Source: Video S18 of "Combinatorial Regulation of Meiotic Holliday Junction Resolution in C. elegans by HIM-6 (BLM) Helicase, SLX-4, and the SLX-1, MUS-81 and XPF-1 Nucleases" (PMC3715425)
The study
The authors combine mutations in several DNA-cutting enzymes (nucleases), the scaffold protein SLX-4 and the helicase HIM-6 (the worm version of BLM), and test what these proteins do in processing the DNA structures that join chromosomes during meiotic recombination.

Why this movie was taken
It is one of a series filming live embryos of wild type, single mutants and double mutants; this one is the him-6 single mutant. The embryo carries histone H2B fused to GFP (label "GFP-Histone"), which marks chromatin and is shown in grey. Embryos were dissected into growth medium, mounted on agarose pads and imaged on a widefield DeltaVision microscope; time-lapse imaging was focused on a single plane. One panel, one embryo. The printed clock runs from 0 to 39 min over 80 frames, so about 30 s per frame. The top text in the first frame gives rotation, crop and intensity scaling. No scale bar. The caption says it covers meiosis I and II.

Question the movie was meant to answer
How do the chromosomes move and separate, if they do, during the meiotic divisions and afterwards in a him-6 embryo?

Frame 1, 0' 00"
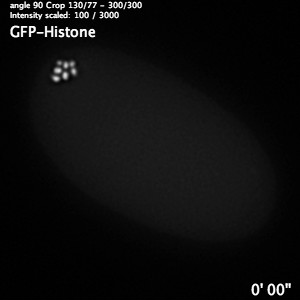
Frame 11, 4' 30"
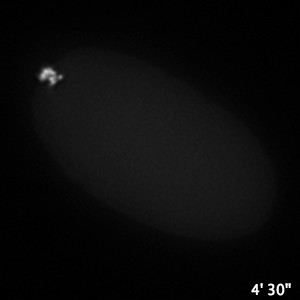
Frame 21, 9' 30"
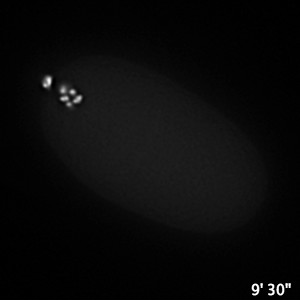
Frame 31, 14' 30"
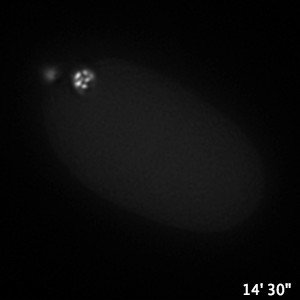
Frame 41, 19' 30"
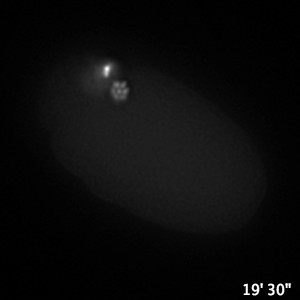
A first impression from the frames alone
Beaded chromatin joins the two anaphase I sets and disperses within about a minute. Seen: at 7' a continuous beaded H2B-GFP strand runs between the cortical and inner sets. By 8' 30" the sets are distinct, with no bright strand between them. The notes report two clean plates in the study's wild-type embryo. Established: HIM-6/BLM helps process recombination intermediates, and unpaired chromosomes can lag at anaphase I in C. elegans oocytes. Inference: the beads are either lagging univalents that each chose a side, or linked homologs that were still separable by nucleases or force. The rapid clearance suggests that any links left by loss of HIM-6 alone are resolvable at anaphase.

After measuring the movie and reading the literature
Stray chromosomes lag between separating sets in him-6
In the one filmed worm egg lacking the BLM helicase, bright chromosome-sized bodies were strung between the two separating chromosome sets for about a minute and then came apart, most simply because some chromosomes had never been joined to their partner, although that cause was not tested.

Limits first. This is one him-6 embryo in one focal plane. The tests that would settle the cause (marking a chromosome, removing SPO-11, z-stacks, more embryos) could not be run, and the score used here missed the dim string in the double mutant that was its only thin-link control.

Seen. As the chromosome sets part in meiosis I, a chain of bright histone-labelled bodies lies between the set leaving at the cortex and the set kept inside. In frame 16 (7'00") the whole figure is one connected object even 80 grey levels above background, where noise is 1.5 levels. The middle beads reach 130-170 levels, in the range of neighbouring chromosomes. The chain is in three objects at 7'30" and in isolated bodies at 8'00"; at 8'30" the cortical mass is compact. One bright body stands alone in the mid-zone at 8'00". The reader's observation is right for 1 of 1 embryo, although only one frame shows the full chain and its onset is hidden by defocus.

Controls. None of the five other movies opened shows the full bright chain. Wild type, slx-1 and xpf-1 have dark gaps between plates at similar separation. But mus-81 shows a brief weaker link that overlaps the him-6 value of frame 17, and the wild-type egg has a small body between polar body and inner set later on. [mus-81; him-6] shows a dim, persistent string.

Inferred. The beads look like whole chromosomes that go one by one to either side. The egg shows seven bodies in one plane in three frames of metaphase I and eight in frames 23-30, where six are expected, yet other frames give five or six, and the total intensity would fit about six. The paper's own counts favour unpaired chromosomes: 32.5% of him-6 pairs are univalents and 4.8% are linked. Lagging univalents are established in worm oocytes: 90% of him-8 embryos against 2% of wild type. I put lagging univalents at about 70% and a viewing-angle overlap at about 17%. The reader's alternative, links dissolving at anaphase, is not shown, and quick clearance does not argue for it because univalents also clear. A separate live study reports no bridges in him-6.

Source. The authors describe single mutants as like wild type at anaphase I, while Fig 6A's legend notes him-6 missegregation and Fig 3 and Table S2 show univalents. The chain in Video S18 was not found in the text passages returned or in Figs 3 and 6. It is an expected consequence of known him-6 univalents, and one embryo gives no frequency.

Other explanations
1. Homologs still joined by recombination links that are cut or pulled apart: about 10%. For: him-6 has 4.8% linked pairs; the double mutant has a string between its sets. Against: linked pairs are about 7 times rarer than univalents; by frame 18 the inner-side gaps fall to about 2-13 levels; a published him-6 live series reports no detectable bridges. Not excluded: the cortical-side gap stays at about 40-50, and thin DNA is invisible here.
2. Tilted or rotating spindle, so normal sets overlap along the viewing axis: about 17%. For: frames 13-15 are partly defocused and the sets re-orient; the mus-81 link also came with defocus; touching separate chromosomes give saddles of 0.37-0.53 at about 9-12 px in slx-1 and mus-81. Against: the frame-16 string is largely in focus and spans about 20 px, where wild-type, slx-1 and xpf-1 plates have dark gaps, and an isolated mid-zone body persists into frame 18. No z-stack, so not tested directly.
3. Chromosome fragments or fusions: about 3%. Small bodies allow it; nothing specific supports it.
A repeated or spliced frame is excluded at frames 14-19, which differ from one another, and the frame-16 beads lie below the display ceiling.

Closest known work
Nearest: PMC4412107 (opened passages): in him-8 and zim-2 oocytes univalents lag at anaphase I, then move as units to the cortex or the embryo. Same: discrete lagging bodies, altered metaphase II counts. Differs: one specific unpaired chromosome, pairing mutants, many embryos, locus-identified. What is left as new: only that one him-6 egg shows a multi-body version of this.
PMC4807058 (opened passages): live H2B-GFP of him-6(ok412), said to show no detectable bridges; bridges in smc-5; him-6. It agrees that him-6 has no bridges, but it could also be read as against a conspicuous chain being usual in him-6.
PMC3715425 (source): him-6 univalents and missegregation.
PMC3715453 (opened): no live him-6 anaphase result in the passages returned.
PMC12541369 (opened): no match for anaphase, lagging or bridges.
PMC3715419 (listed, not opened).

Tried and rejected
- Gaussian-fit intensities to separate univalents from bivalents: no two size classes, and focus makes ratios unreliable. Came out against a clean univalent count.
- Counting bodies with one detector: wild type, slx-1 and xpf-1 reach 6 at most, mus-81 7 once, him-6 8 in frames 23-30 but 6 in 21, 22 and 31. Single-plane undercounting and edge-on sisters stop this being firm.
- Residual thread in frames 18-19: near background on the inner side; cortical-side gap stays at about 40-50 in frame 18, so a link there is not excluded.
- Positive control for thin links failed: the dim string in [mus-81; him-6] is visible by eye, but the saddle score gave 0.00 in frames 13-17 and line profiles did not follow it cleanly. The score detects bright chains only; zeros in controls do not exclude thin threads.
- The score also gives high values when clusters are close or defocused (mus-81 frame 8, 1.0 at 6.6 px; him-6 frame 14, 1.0 at 6.4 px; double mutant frame 18, 0.55), so only separations beyond about 16 px were compared.

